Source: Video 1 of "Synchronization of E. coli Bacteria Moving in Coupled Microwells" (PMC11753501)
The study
The authors make small cavities in PDMS, a transparent silicone, place a culture of swimming E. coli over them, and film how individual cells move in confinement. In other experiments they vary the cavity size and shape, or connect neighbouring cavities with narrow channels.

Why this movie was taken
It is the overview of the basic assay, with many separate, unconnected circular cavities in one field. The cavities are 8 µm in diameter and 2.5 µm deep. The strain is delta CheA, a chemotaxis mutant that the authors call "smooth sailing" (it swims with little or no tumbling). There is no fluorescent marker: this is transmitted light through a 100× oil objective (called phase contrast in the main text, bright-field in the methods), at 30 °C. The grey circles in the regular array are the cavities. Recordings in the study were typically taken every 0.23 s; the interval for this file is not stated and no clock is printed. Scale bar 10 µm.

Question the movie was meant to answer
What do E. coli cells do when they swim over an array of cavities of this size, how many occupy a cavity, and how do they move there?

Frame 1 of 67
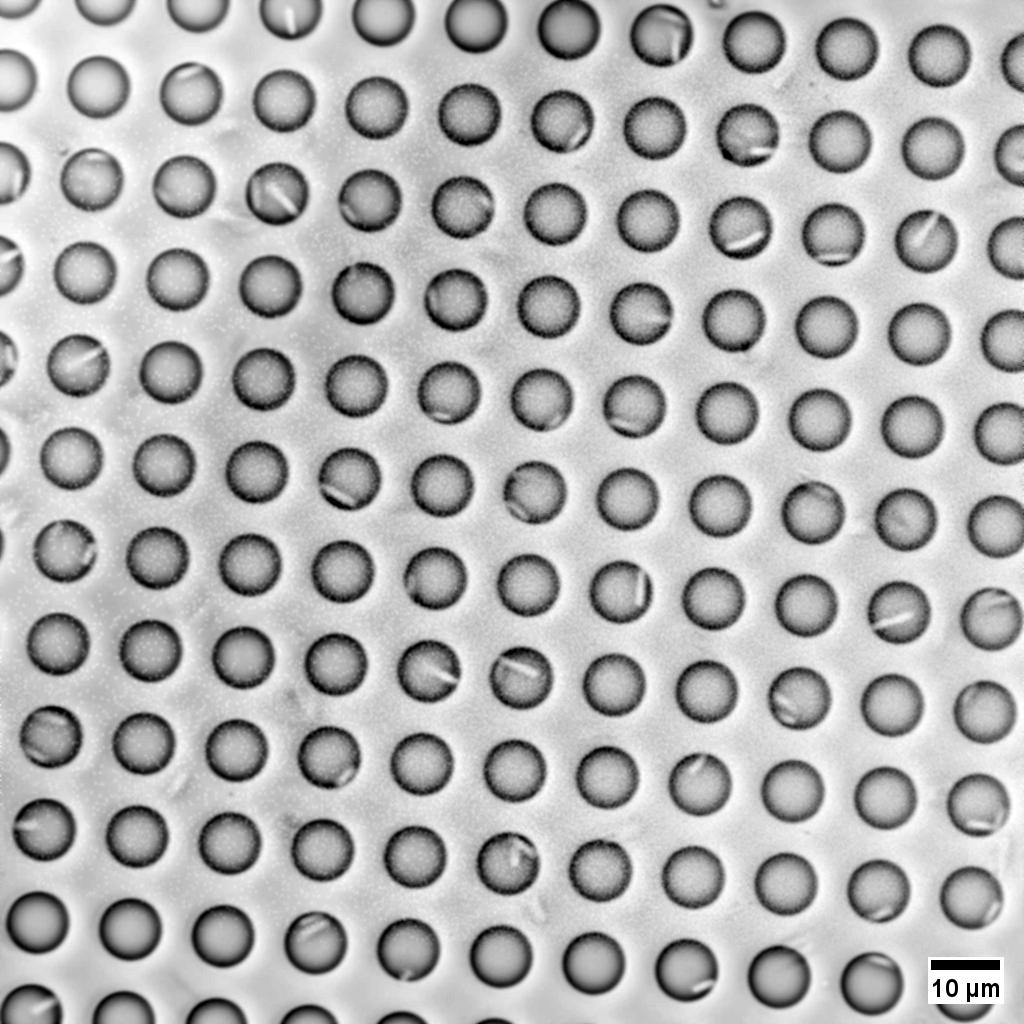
Each bright rod is an E. coli cell a few micrometres long. It is normally driven by a bundle of rotating helical flagella too thin to see here. In wild-type cells, the kinase CheA phosphorylates CheY, and CheY-P switches flagellar motors from counterclockwise to clockwise, so the bundle loosens and the cell tumbles. Without CheA, motors stay almost entirely counterclockwise, so these cells should keep pushing forward and turn mainly through rotational diffusion and contact with surfaces. A cavity 8 µm wide is only about two body lengths across, and the flagella make the swimmer longer still, so a cell should meet the wall within a fraction of a second. The experiment asks how often such cells occupy these pockets, and what path they follow inside.

At this moment occupancy is sparse: most cavities look empty, and most occupied ones hold a single cell. One near the top of the close-up may hold two, a rod across the middle and a fainter one by the wall. Many rods lie along the rim, as expected if persistent swimmers are trapped and guided by walls, while others cross the interior or point at the wall. Faint streaks between cavities are probably out-of-focus cells outside them. A single frame cannot show which cells are swimming, or in which direction.

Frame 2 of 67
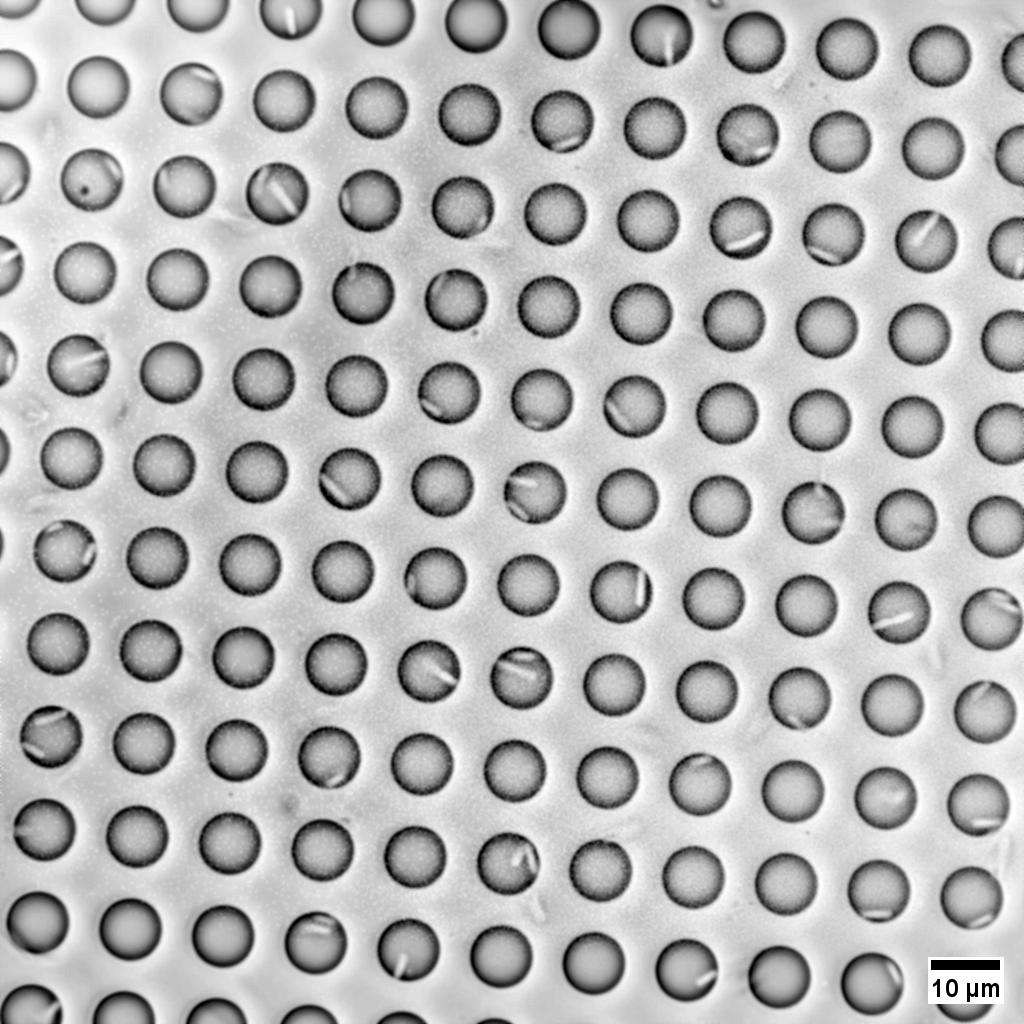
Many of these CheA-less cells are swimming along the cavity walls, and almost all those I can follow circle the same way. Rods on the bottom rim have shifted toward the lower left, those on the left rim upward, and those at the top toward the right, which is clockwise in this view, assuming each took the shorter arc between frames. Wall-guiding alone would allow either direction, so the shared direction points to the swimmer's own chirality. In E. coli near surfaces, the counterclockwise flagellar bundle and counter-rotating body feel opposing sideways drag, which curves the path; probably that bias, from the cavity's floor or roof, selects the direction here.

Other cells, lying across cavities, hardly moved or turned only about 10° clockwise with one end at the wall, so they may be adhered, poorly motile or pushing into the wall. Two cavities near the middle now show a second rod, and rods straddle the rims of two others. Cells therefore probably still pass between cavities and the fluid outside, though one interval cannot separate entry from exit.

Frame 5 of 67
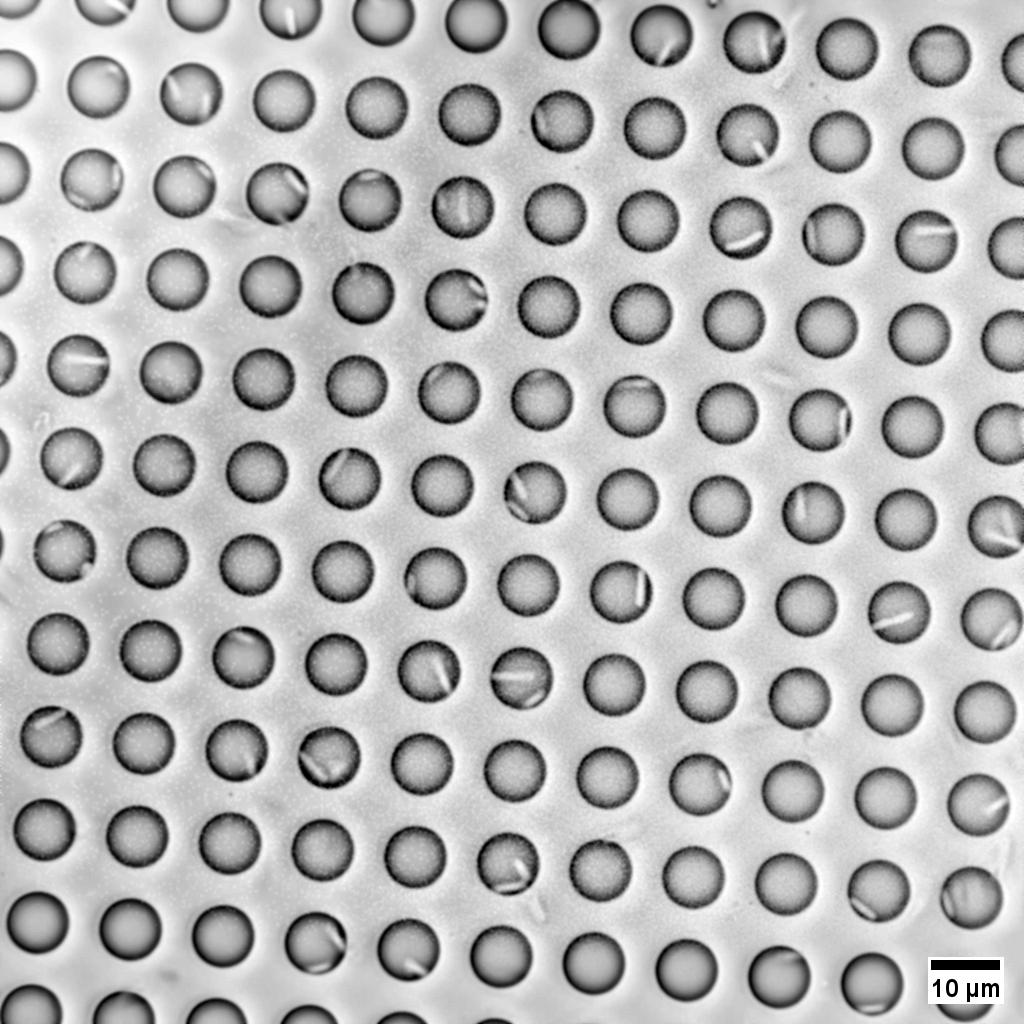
Most CheA-less cells keep circling the walls clockwise in this view, now over several consecutive steps. Single cells glide from the lower left past the left wall toward the top, or from the left over the top to the upper right, mostly about 25–40° per frame. If the interval is 0.23 s, that is very roughly 6–9 µm/s, slower than typical free swimming; drag from nearby surfaces probably contributes. Such even progress supports the shorter-arc reading and fits motors that rarely switch.

Not all cells lying across cavities are stuck: at least three pivot clockwise by roughly 10–20° per step with one end at the wall, pushing into it or partly adhering, while a few others stay fixed.

Occupancy is turning over. Several empty cavities gained a cell, one of which soon shifted clockwise along the wall; others lost theirs, and a few hold two. The direction is not universal: one newcomer slides counterclockwise from the upper right over the top, and another swings from the bottom toward the right. Confinement is therefore leaky, with residence from a few frames to longer.

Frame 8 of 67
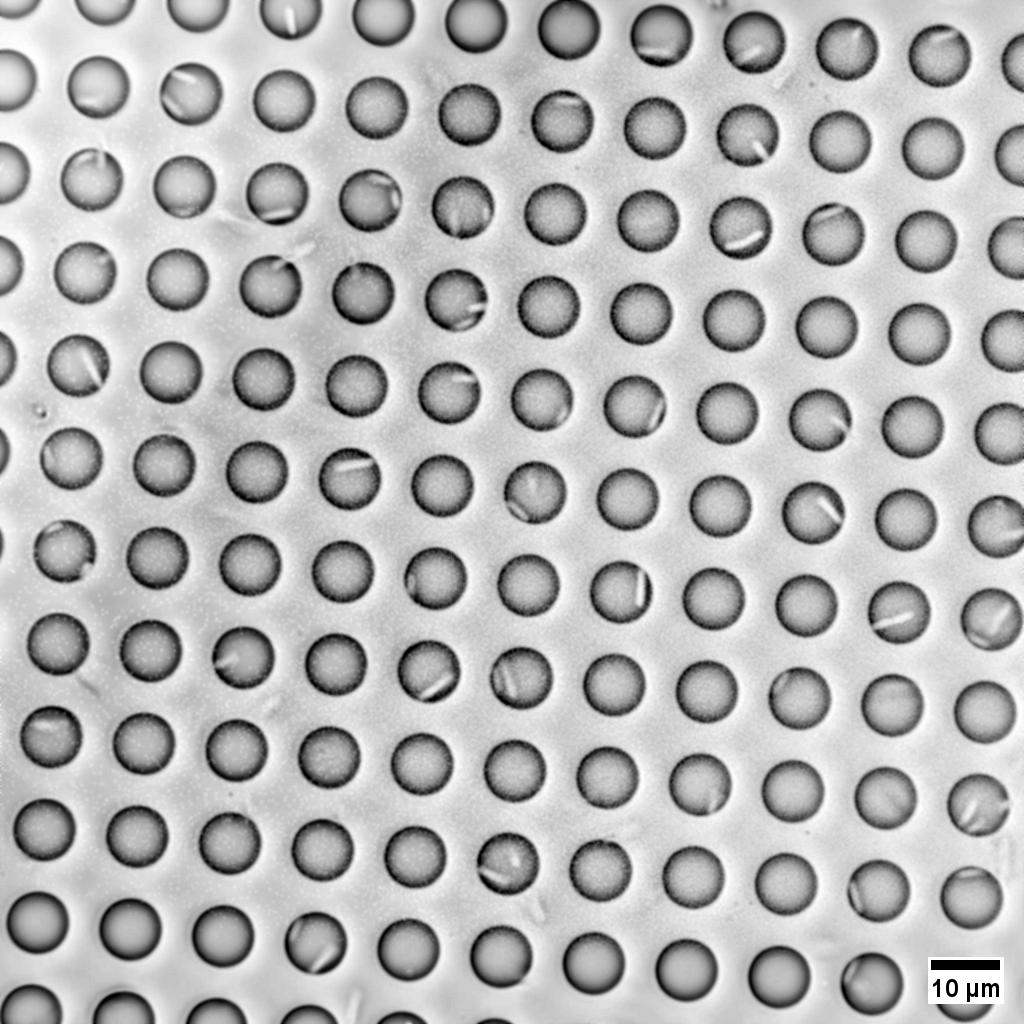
Most CheA-less cells keep running clockwise along the walls. Two neighbours each travel from the upper right past the right wall to the bottom, about 45° per step, while the next cell along covers nearly 25°. Because chemotaxis signalling is absent in all of them, this spread probably reflects differences in thrust, body length or distance from the floor or roof.

Cells crossing the interior mostly turn clockwise too. One pivots about 60° over three steps with its outer end at the wall, and a mid-cavity rod turns faster. In one shared cavity, a cell seems to slip past a nearly stationary partner, so two can fit without jamming.

A recent arrival breaks the rule: it slides counterclockwise from the top to the left wall, then jams with one end against it. It came in on that heading, so it need not have reversed.

Exchange continues: a rod outside one cavity now reaches over its rim, and a wall-swimmer nearby pokes out over its own, though neither has crossed. Several other cavities emptied or filled, and a few rods remain fixed, probably adhered.

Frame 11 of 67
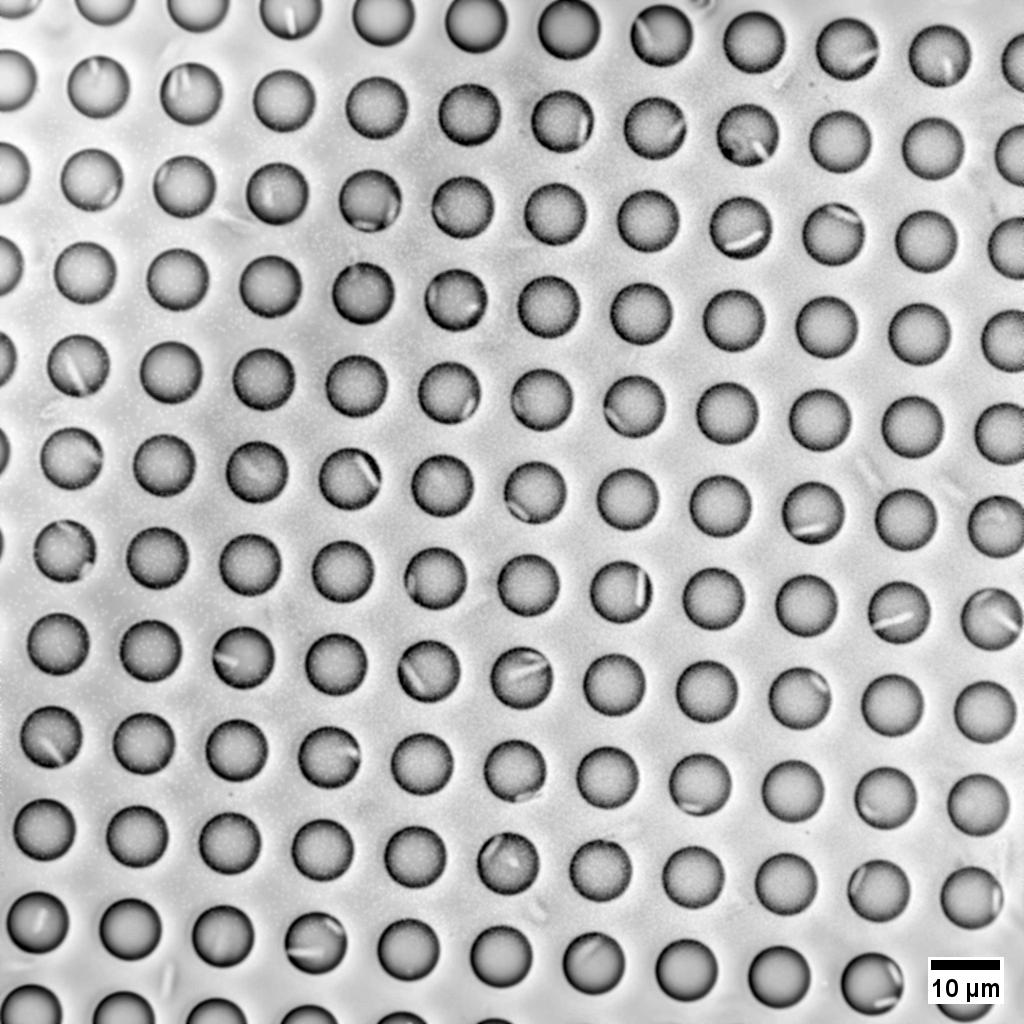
At least two lone CheA-less wall-runners have now closed a full clockwise lap, each in about nine steps, so the wall path is a sustained circuit; if the interval is 0.23 s, a lap takes about 2 s. Two cells can also share a cavity and circulate: in one, both rods advance clockwise from the right wall, the leader reaching the bottom while the follower stays roughly a quarter turn or less behind. Elsewhere, one rod travels from the bottom to the left wall past a partner that stays near the right side.

Contact with the wall is not permanent, though. One cell ran from the bottom up the left side, then appeared fainter in the interior, perhaps lifting toward the opening. The arrival that slid counterclockwise still has one end at the left wall, but its body now pivots clockwise.

Of the two cells seen over rims, the wall-swimmer stayed inside and now moves down the right wall, while the outsider has gone without entering. A cavity that held two cells has also emptied, whereas a few rods remain fixed, probably adhered.

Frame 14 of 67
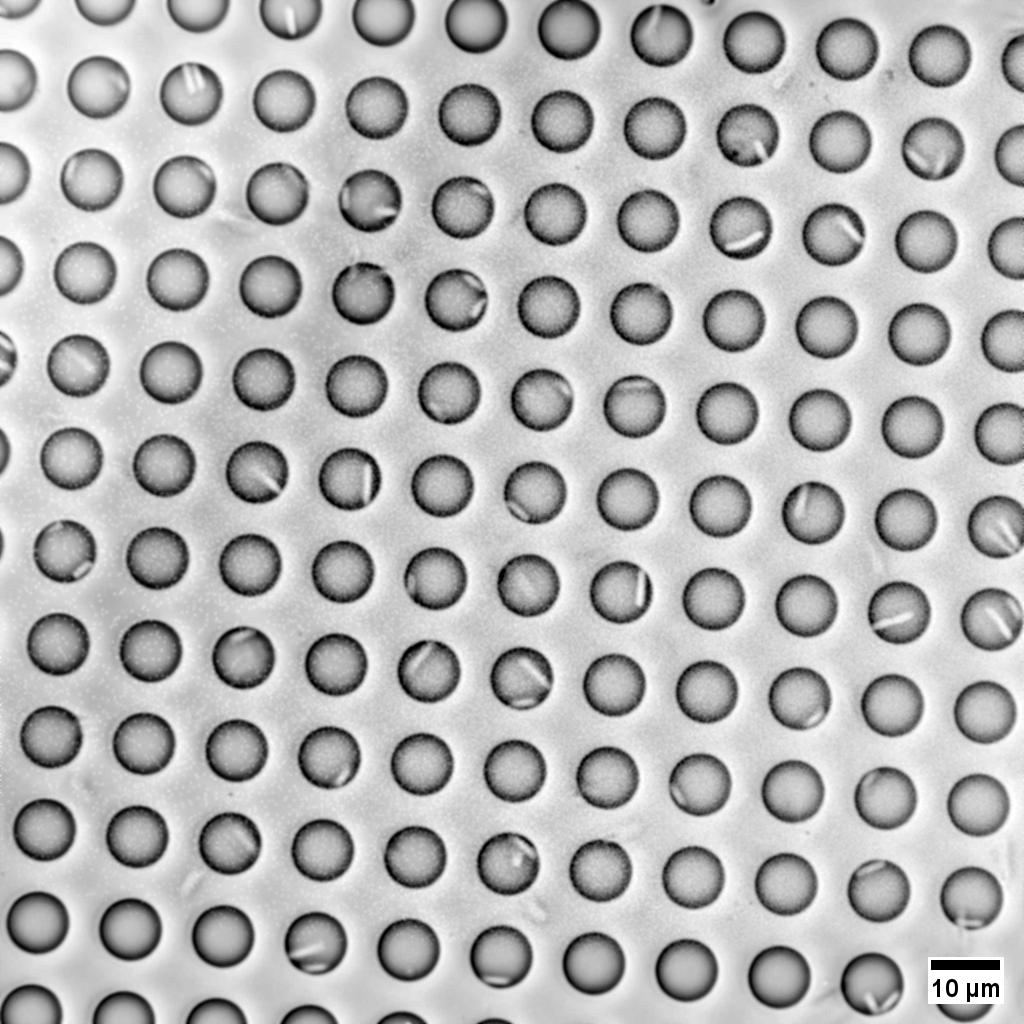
Most mobile CheA-less cells still run clockwise: in one group of neighbouring cavities, lone cells pass from the left wall over the top to the upper right, or from the lower left up to the top. Rods crossing other cavities turn clockwise too, one by about 60°. One cell changes its circuit: the arrival that had slid counterclockwise and jammed at the left wall swings its inner end round clockwise and now runs clockwise up to the top. Turning bias acting on a pinned cell could do this without any motor switching.

Shared cavities show that company can alter spacing. In what looks like the pair noted earlier, the leader goes on from bottom to left wall, but its follower swings away from the rim and points into the lower right wall. In a cavity nearby, one cell rounds the top and closes on a partner lingering at the right wall. Flagellar or hydrodynamic contact may contribute, but an uneven wall or brief sticking could also stall a cell.

Another cell drives one end into the wall and then holds that angle. Exchange persists: one cell reaches across its rim and is gone a frame later, while an empty cavity acquires apparently two cells.

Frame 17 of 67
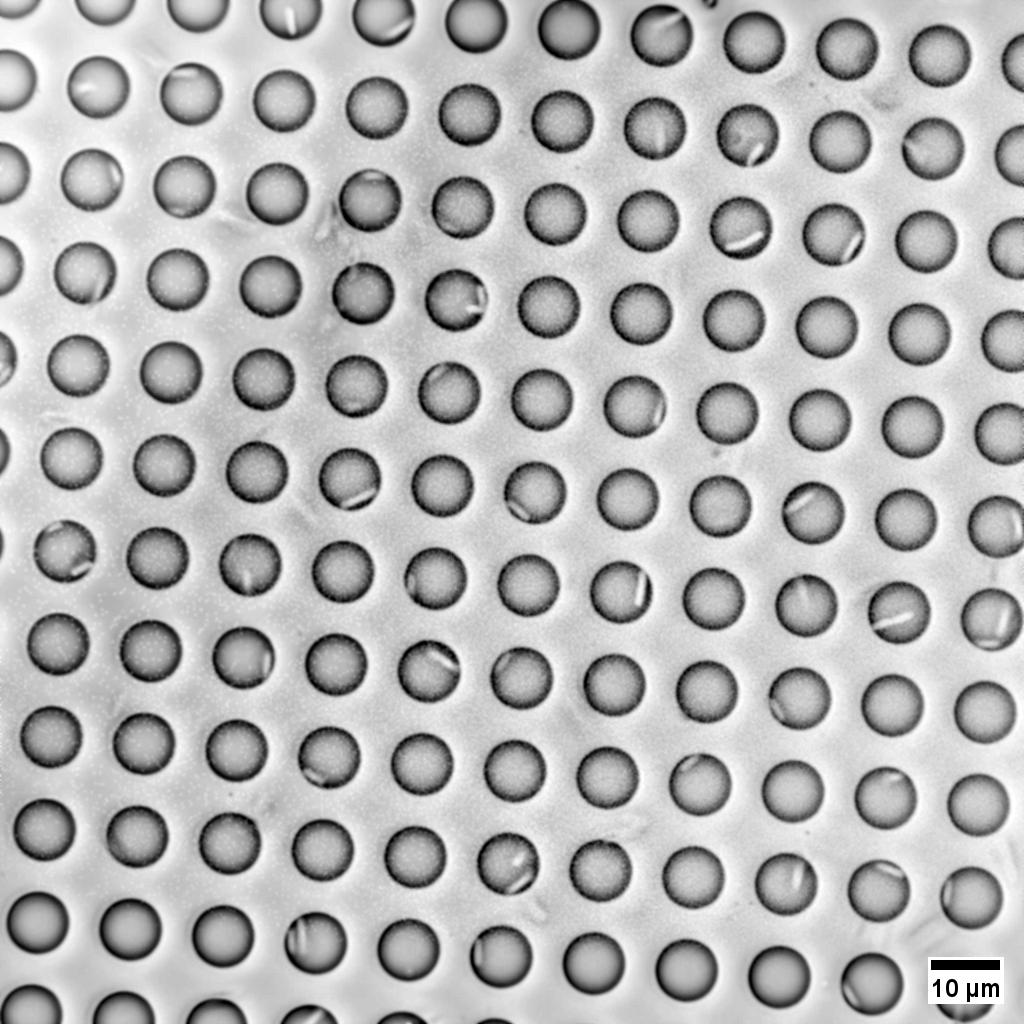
The cavities are both letting CheA-less cells in and feeding them onto the clockwise wall path. Near the bottom edge of the array, a cell that had just reached the bottom wall of an empty cavity runs clockwise to the left wall in three steps, about 30° each, so one continuous swim can bring a cell in and onto the wall.

Exit looks just as quick. In one shared cavity, the interior cell drives an end over the right rim and then vanishes, probably leaving, while its partner keeps going from bottom past the left wall to the upper left. Next door, a cell crossing the middle slips over the bottom rim and is gone. Another cavity holds a cell for only about two frames.

Pairs take different courses. In one cavity a wall-hugger catches a longer partner angled into the wall, and the two shift clockwise side by side. In another, two parallel rods pressed end-on into the top wall swing counterclockwise; one then lies flat along the top and the other is gone. Elsewhere, a runner passes a partner that stays near the centre as a short, changing spot, perhaps tilted with one end stuck. A few rods stay fixed, probably adhered.

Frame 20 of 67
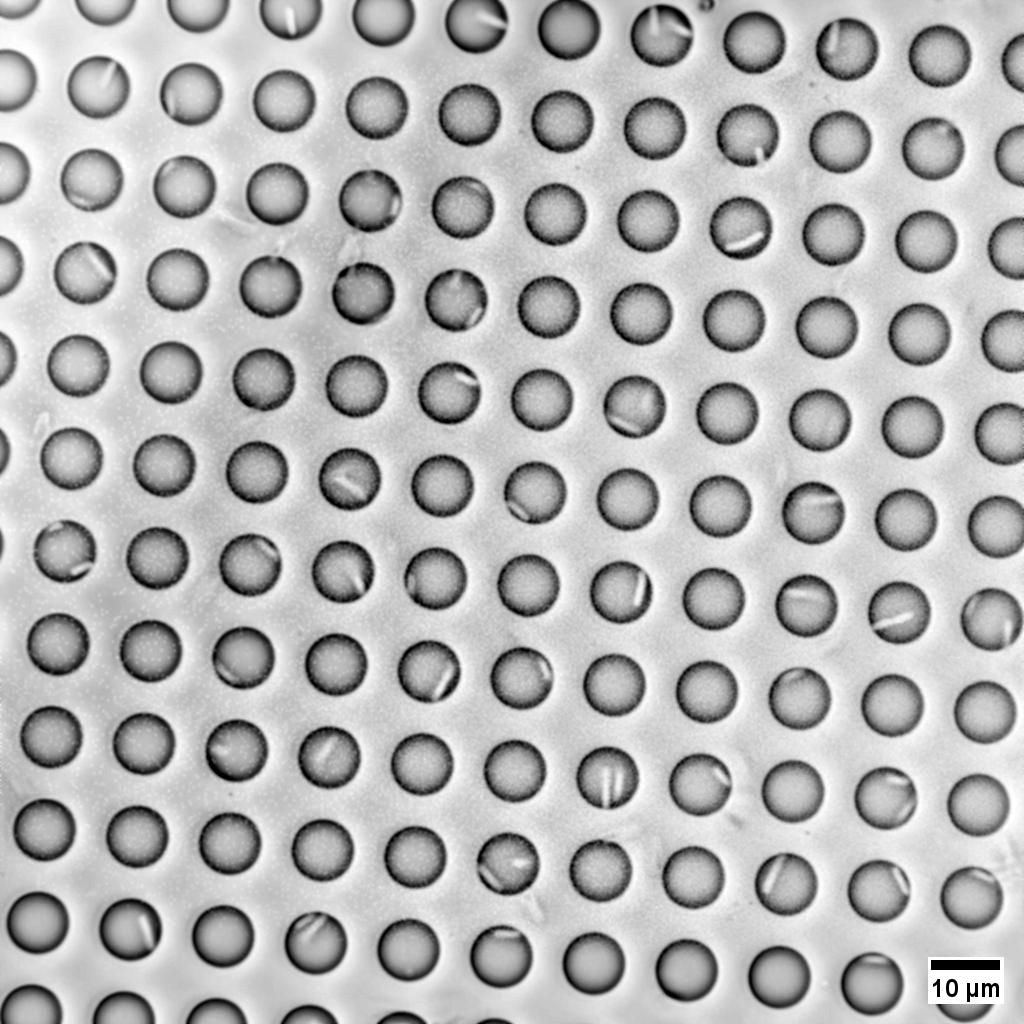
Counterclockwise travel now holds for several steps in one cavity. The CheA-less rod left along the top wall when its parallel pair broke up swims past the upper left to the lower left, about 35° per step. Both cells there had been pinned against the wall, and that cavity's swimmers ran clockwise early on, so this is probably a change of direction produced by the body swinging round. Motors need not have switched: E. coli lacking CheY also reverse after jamming, as the flagella roll round the body (PMC7326100).

A second case begins at entry. A cell crosses the bottom rim of a cavity toward the upper left of the array, heads up the right wall, then turns across the upper right; its heading probably set the side of the wall, and near the opposite floor or roof the swimmer's curvature would also flip.

Most neighbours still run clockwise. One crosses from the bottom to the top, then turns clockwise along the wall, while a wall-swimmer peels off the bottom into the middle. Exchange continues: a cell drops in over one top rim, and an empty cavity gains what look like two parallel cells. Several adhered rods stay put.

